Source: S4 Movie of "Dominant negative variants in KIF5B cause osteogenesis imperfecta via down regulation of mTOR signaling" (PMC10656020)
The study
The authors study a variant in the human kinesin-1 heavy chain gene KIF5B, found in patients with a skeletal disorder. They edit the matching change, Thr90Ile (T90I), into the C. elegans counterpart, unc-116, and test what it does in the animal.

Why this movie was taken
It is part of a test of mitochondrial cargo transport along microtubules. It shows an unc-116(T90I) heterozygote (label "T90I hets"); a companion movie shows the T90T control edit. Mitochondria in touch neurons carry GFP (jsIs609, mec-7p::mitoGFP), shown here in greyscale, bright on dark. The neurite filmed is the anterior neurite of an ALM touch neuron, in an L4 worm immobilised with levamisole. Single panel, spinning disk confocal, 63x objective, one frame per second for 5 min; printed clock 0 to 300 s. Scale bar 10 µm. The frames do not label which end lies towards the cell body. Some image series in the study were aligned to correct for worm movement; whether this one was is not stated.

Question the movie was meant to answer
How do the labelled mitochondria in the neurite behave over 5 min in this genotype: do they move, and if so how many, how far and how fast?

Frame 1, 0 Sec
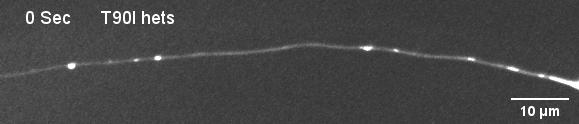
The ALM touch neuron supplies its long anterior neurite with mitochondria by hauling them along microtubules, which in this axon are known to point plus-end outward. Kinesin-1, with UNC-116 as its heavy chain, drives outward transport, while dynein carries cargo back toward the cell body. In healthy touch neurons most mitochondria are docked at any moment, and a minority run at a few tenths of a micrometre per second or faster. T90I probably affects the nucleotide-binding pocket of the motor domain. Because heavy chains work in pairs, a heterozygote can form mixed dimers, so the variant could impair the normal copy as well as itself.

In this neurite, mitoGFP marks roughly seven or eight distinct mitochondria or small clusters over about 100 µm. They are unevenly spaced, with a stretch of about 35 µm lacking any bright mitochondrion. Faint signal along the shaft, perhaps reporter outside mitochondria, outlines the axon, which looks continuous and unbeaded. Mitochondria are densest where the process thickens and brightens at one edge, probably the cell-body end, though this is unlabelled.

Mitochondria have therefore reached the axon, but one frame cannot show whether they are docked, paused or moving. The next five minutes test that.

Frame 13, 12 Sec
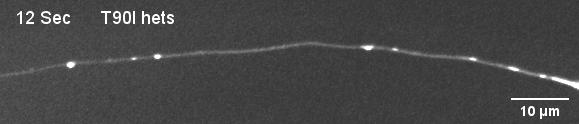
Mitochondria are holding their positions along the axon, and none makes a motor-driven run. A mitochondrion carried at even 0.3 µm/s would have covered nearly 4 µm in these 12 s, yet every bright mitoGFP-marked one can be matched to its starting place, with none entering or leaving the mitochondrion-poor stretch. Near the presumed cell-body end, several mitochondria shift together by about 0.2–0.3 µm with the neurite itself, which fits slight body movement or stretch. One small mitochondrion between the two brightest of the far group creeps perhaps 0.3 µm away from the thick end relative to its neighbours, too little to separate from local stretch or jitter on its anchor.

The stationary mitochondria are probably docked to the cytoskeleton or lack engaged motors. That does not yet point to T90I, because in healthy touch neurons most mitochondria also stay put over so short a time.

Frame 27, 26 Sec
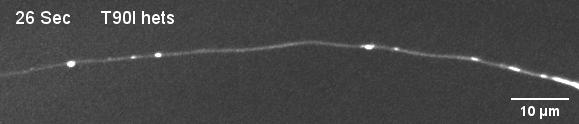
The mitochondria remain anchored for another 14 s, and none breaks into a run. Those nearer the presumed cell-body end shift about 0.2–0.4 µm toward that end, while the far group moves 0.1 µm or less. A displacement that is larger toward one end fits slight stretch or relaxation of the worm's body better than motors pulling each mitochondrion separately. The small mitochondrion in the far group keeps creeping the other way, by a further 0.15 µm or so relative to its two bright neighbours. At roughly 0.01 µm/s this is far too slow for a run, but its persistence suggests a loosely held organelle under a weak outward pull rather than random jitter on a tether.

A very dim mitoGFP spot about 7 µm beyond the farthest bright mitochondrion also holds its place. It may be a small mitochondrion or a local thickening of the axon. The mitochondrion-poor stretch stays empty of moving cargo, so no visible mitochondrion crosses it in either direction. Kinesin-driven and dynein-driven runs are therefore equally absent so far. Twenty-six seconds is still too short to tell a T90I defect from ordinary docking.

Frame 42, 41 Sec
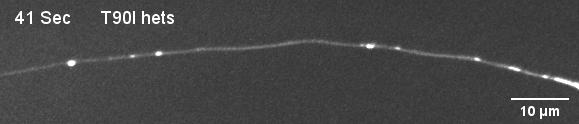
A small, faint mitochondrion comes apart from the outer flank of the bright one beside the mitochondrion-poor stretch, while everything else stays docked and no run occurs. Its mitoGFP formed only a shoulder on the bright organelle; now a dim gap of shaft separates the two, and their centres lie about 1.4 µm apart. The bright one slides about 0.2 µm toward the thick end while the faint one stays where it was. The faint one may therefore be held by its own anchor as its neighbour is carried off; division of one organelle or separation of two overlapping ones would look the same.

Toward the presumed cell-body end, mitochondria slide 0.35 µm or less toward the thick end, and by unequal amounts, with the elongated one almost still. Slow body stretch probably carries most of them, but it is not perfectly uniform. The very dim spot beyond the farthest bright mitochondrion stays in place with steady average brightness. No mitochondrion crosses the poor stretch.

Forty-one seconds without a run fits stable docking, but it cannot show whether T90I lowers the chance that a motor starts one. Such starts are infrequent even in healthy touch neurons.

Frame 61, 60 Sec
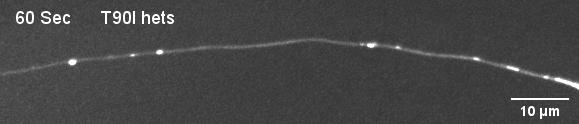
The mitochondria finish the first minute without a kinesin- or dynein-driven run, though one starts to slide. Over these 19 s even a slow 0.3 µm/s run would carry a mitochondrion nearly 6 µm, yet most bright mitoGFP-marked ones stay within about 0.2 µm of where they were at 41 s. The exception is the elongated mitochondrion toward the presumed cell-body end: it moves about 0.3 µm outward while the bright ones farther out shift about 0.2 µm the opposite way. Shortening of the axon between them could do this, as could a slow pull on that organelle.

The faint mitochondrion that came apart from the bright one beside the poor stretch remains a separate body, with centres about 1.5 µm apart. The poor stretch itself stays uncrossed. The very dim spot beyond the farthest bright mitochondrion stays about 7 µm away, so it is probably a weakly labelled anchored mitochondrion or a slight axon swelling.

A minute without runs suggests stable anchoring, but with so few mitochondria it cannot separate a T90I effect from rare run initiation.

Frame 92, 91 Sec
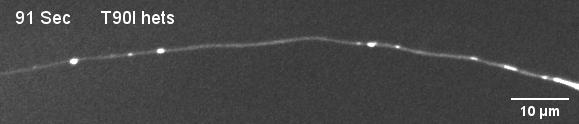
Two small mitochondria make brief outward moves, but no motor carries one on a sustained run; a 0.3 µm/s run would cover about 9 µm in this interval. The smallest of the far group jumps about 0.6 µm away from the thick end between 67 and 68 s, while its two bright neighbours drift slowly the other way. It then partly returns and steps out again, which stretch cannot easily explain. It looks like a loosely tethered organelle tugged briefly by motors. At nearly the same time, from about 62 to 80 s, the faint mitochondrion outside the bright one beside the poor stretch moves about 0.7 µm outward into that stretch, leaving its neighbour still. A small worm movement might have loosened both, but the bright ones do not jump, so each probably has its own pull.

Near the presumed cell-body end, mitochondria shift about 0.4–0.5 µm outward, reversing their earlier slide, while the bright one beside the poor stretch barely moves. The axon there is probably shortening by 1–2%, though slow transport could contribute. The very dim spot keeps its place, and nothing crosses the poor stretch.

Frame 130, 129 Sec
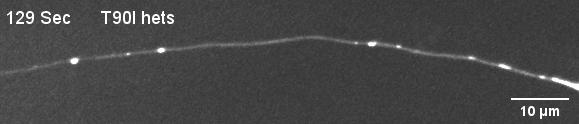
Motors now visibly move one mitochondrion. The smallest of the far group holds its place until about 114 s, then runs roughly 1.7 µm toward the presumed cell body by 120 s. It turns at once, is back at its starting place by about 125 s, and by 129 s lies about 0.6 µm beyond it. Its bright neighbours stay put, so stretch cannot explain this. Each fast leg averages about 0.3 µm/s, probably dynein-driven inward and kinesin-driven outward. Its earlier small steps may have been shorter bouts of the same motor tugging. Elastic recoil could help the return, but would not by itself carry the organelle past its starting place, so some outward transport probably persists despite T90I.

The faint mitochondrion outside the bright one beside the poor stretch creeps outward about 0.4 µm more, near 0.01 µm/s. Near the thick end, an elongated mitochondrion slides outward about 1 µm in 38 s, twice as far as its outer neighbour. It may be creeping slowly or changing shape while the axon shortens. The other mitochondria remain docked, and none crosses the poor stretch.

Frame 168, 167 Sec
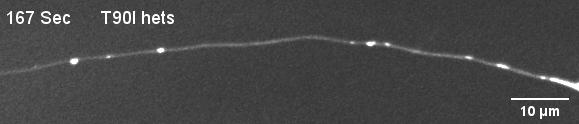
Outward transport now clearly works in this T90I heterozygote. The small far-group mitochondrion runs about 4 µm away from the presumed cell body between 129 and 148 s, reaching roughly 0.5 µm/s at its fastest. Its two bright neighbours stay still, so the axon is not simply stretching. The run carries it well past its original site, which makes elastic recoil a poor explanation; kinesin-1, known to drive outward mitochondrial transport, is the likely motor. The mitochondrion then stalls about 5 µm short of the outermost bright one until 165 s, and by 167 s has gone back almost 1 µm, probably as dynein engages.

A second mitochondrion also leaves its site: after about 142 s it creeps outward nearly 2 µm, closing on the bright one beside the poor stretch at under 0.1 µm/s. That slowness suggests drag from a tether or opposing motors. On that bright one's outer side, the faint mitochondrion continues its own creep by about 0.5 µm.

The other mitochondria move little, and the poor stretch remains uncrossed. The outward motor may be normal UNC-116, mutant or mixed; this movie alone cannot say.

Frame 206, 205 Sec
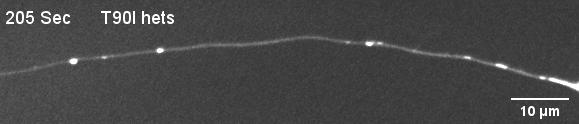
Opposing motors keep shuttling the small far-group mitochondrion. It runs about 1.7 µm toward the presumed cell body by 173 s, at about 0.3 µm/s on average and probably on dynein, then reverses. It returns about 0.7 µm by 180 s and slows to roughly 0.04 µm/s as it passes a very faint stationary spot on the shaft. It quickens again after 199 s, ending about 0.6 µm beyond its 167 s position. The spot might mark a local obstacle, although the mitochondrion crossed it quickly on earlier passes. Its bright neighbours stay put, so these are its own movements. Kinesin-1 probably powers the outward legs, but reversals leave little net progress over these 38 s.

The second mobile mitochondrion creeps about 1 µm farther outward, relative to the bright one beside the poor stretch, at about 0.03 µm/s. It now nearly touches that docked neighbour, though nothing shows fusion. On the neighbour's outer side, the fainter mitochondrion keeps creeping outward by about 0.5 µm, steady but too slow to call a run.

The others remain essentially docked, and the poor stretch is still uncrossed. Slow, interrupted outward movement could reflect weakened kinesin, but tethering or dynein tugging would look similar without the T90T comparison.

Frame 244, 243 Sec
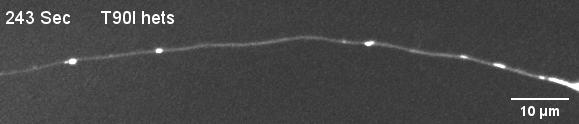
Outward transport now wins for the small far-group mitochondrion, which runs into a docked neighbour. It advances about 0.5 µm by 211 s, stalls until about 221 s, then covers some 3.5 µm in 9 s, near 0.4 µm/s and briefly 0.6. By 231 s it is indistinguishable from the outermost bright mitochondrion. From about 234 s a small bright body projects from that neighbour's outer side, and by 243 s lies about 1.1 µm from its centre. This is probably the same organelle sliding along its neighbour more slowly, although a transient merger or a new protrusion could look similar. If it is the same one, it has netted roughly 6 µm since 205 s. Kinesin-1 probably powers this, so T90I does not abolish outward runs.

The second mobile mitochondrion creeps its last 1–1.5 µm into overlap with the docked one beside the poor stretch; fusion cannot be resolved. The fainter one beyond edges out another 0.5 µm or so, while the others move little and the poor stretch remains uncrossed.

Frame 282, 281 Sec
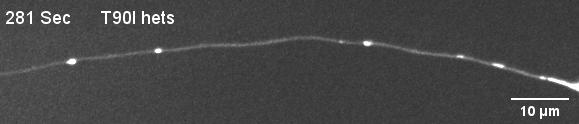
The small far-group mitochondrion fails to break clear of its docked neighbour. The separate tip, probably this mitochondrion, holds about 1.1–1.2 µm outside the neighbour's centre until about 249 s, then draws back by 256 s and remains only as a taper through 281 s. An outward pull probably gave way to dynein or elastic recoil, or the two organelles are tethered or fused. A transient protrusion of the neighbour itself remains possible. The dim spot about 7 µm beyond keeps its place, so nothing visibly travelled on.

The second mobile mitochondrion stays with the docked one beside the poor stretch, and the pair becomes more compact, which fits closer overlap or fusion without distinguishing them. The faint one on that pair's outer side still edges away, by 0.2 µm or so. Toward the presumed cell body, a small mitochondrion edges outward about 0.5 µm, slightly more than its neighbours.

No long run occurs, and the poor stretch remains uncrossed. Outward movement is possible in this heterozygote, but both mitochondria that reached a docked one stayed with it; whether T90I weakens transport needs the T90T comparison.

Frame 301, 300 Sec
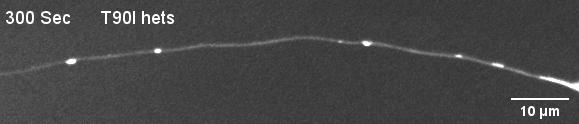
The axon ends the recording with its mitochondria docked again, and no motor-driven run begins in the last 19 s. The bright mitochondria shift by only about 0.1 µm. The small one toward the presumed cell body edges outward another 0.3 µm or so, and the dim distal spot holds its place. At the thick end, a small mitochondrion again loses its visible gap from the brighter process behind it. The gap closed briefly before, near 274 s, and reopened, so this is probably slight sliding of neighbouring organelles rather than fusion, though fusion cannot be resolved. Neither organelle that joined a docked neighbour visibly re-emerges, consistent with tethering or fusion at those sites.

Over five minutes, three of roughly nine mitochondria clearly travelled. One shuttled both ways at about 0.3–0.6 µm/s in its faster bouts and netted about 11 µm outward; one crept outward 4–5 µm, mostly below 0.1 µm/s; a faint one separated from a docked neighbour and crept to about 4.6 µm from its centre, near 0.01 µm/s. None crossed the poor stretch. Outward transport therefore persists in this T90I heterozygote, but one neurite cannot show whether its frequency or speed is reduced.

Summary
Kinesin-1 is known to carry mitochondria outward along axonal microtubules and dynein to return them, while docking holds most in place. For the first 110 s this axon's mitochondria made no sustained run. A faint one did come apart from the docked one beside the mitochondrion-poor stretch: a mere shoulder at 0 s, it was separate by 41 s and crept outward through 300 s. A small distal mitochondrion, after brief outward steps, began shuttling at about 114 s. It ran 1.7 µm inward by 120 s, turned, ran roughly 4 µm outward at 129–148 s, reversed from 165 to 173 s, and reached the outermost docked mitochondrion by 231 s, about 11 µm from its starting place. A tip beyond that neighbour withdrew by 256 s.

From about 142 s, another mitochondrion crept 4–5 µm outward to join the docked one beside the poor stretch. Mitochondria nearer the presumed cell body first slid up to 1 µm toward the thick end, then 2.5–3 µm outward. The three main docked ones kept their spacing to within about 0.5 µm.

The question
Mitochondria do move in this T90I heterozygote. Three of about nine clearly travelled. One covered about 11 µm net outward, with fast bouts of about 0.3–0.6 µm/s and reversals; one covered 4–5 µm, mostly below 0.1 µm/s; the faint one ended 4.6 µm from its neighbour's centre at about 0.01 µm/s. None crossed the 36 µm poor stretch. In levamisole-treated touch neurons with the same reporter, outward runs average 0.29 µm/s and inward ones 0.40 µm/s (PMC8260276), so the fast bouts here are not unusually slow.

The companion T90T neurite, filmed for the same time, looks much busier: roughly eight mitochondria or fainter particles move, several run about 20 µm, and some cross its own mitochondrion-poor stretch. Faint movers like those are not seen here. This suggests fewer and shorter runs with T90I rather than slower motors, but one neurite of each genotype cannot establish it. "Outward" also assumes the thick end faces the cell body.

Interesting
1. Two travelling mitochondria ended at docked ones. These sites may trap cargo by tethering, fusion or local microtubule features. The joining is fairly certain; its cause is not. In levamisole-treated wild-type touch neurons only about 40% of outward movers cross a docked mitochondrion (PMC8260276), so stopping there need not reflect T90I. Photoactivating GFP in one partner would test fusion, and filming tagged microtubule ends would test the track.

2. The faint mitochondrion left a docked one's flank by 41 s and then crept away almost steadily. It may have divided from that neighbour or separated from overlap. One study saw no docked mitochondrion divide in 4.6 h of filming touch neurons (PMC8260276), which favours overlap. The separation is certain, its origin uncertain. Super-resolution imaging, with and without loss of the fission protein DRP-1, could distinguish these.

3. Mitochondria near the thick end crept outward by unequal amounts: the elongated one moved mainly between about 45 and 129 s, its outer neighbour more evenly until the end. From 100 s both moved about 2 µm, while the faint shaft around them shifted only about 0.7–0.9 µm. Axon shortening therefore explains part at most, and slow or tethered transport is possible. Confidence is moderate. An immobile axonal landmark in a second channel, compared in T90T and T90I animals, would test it.

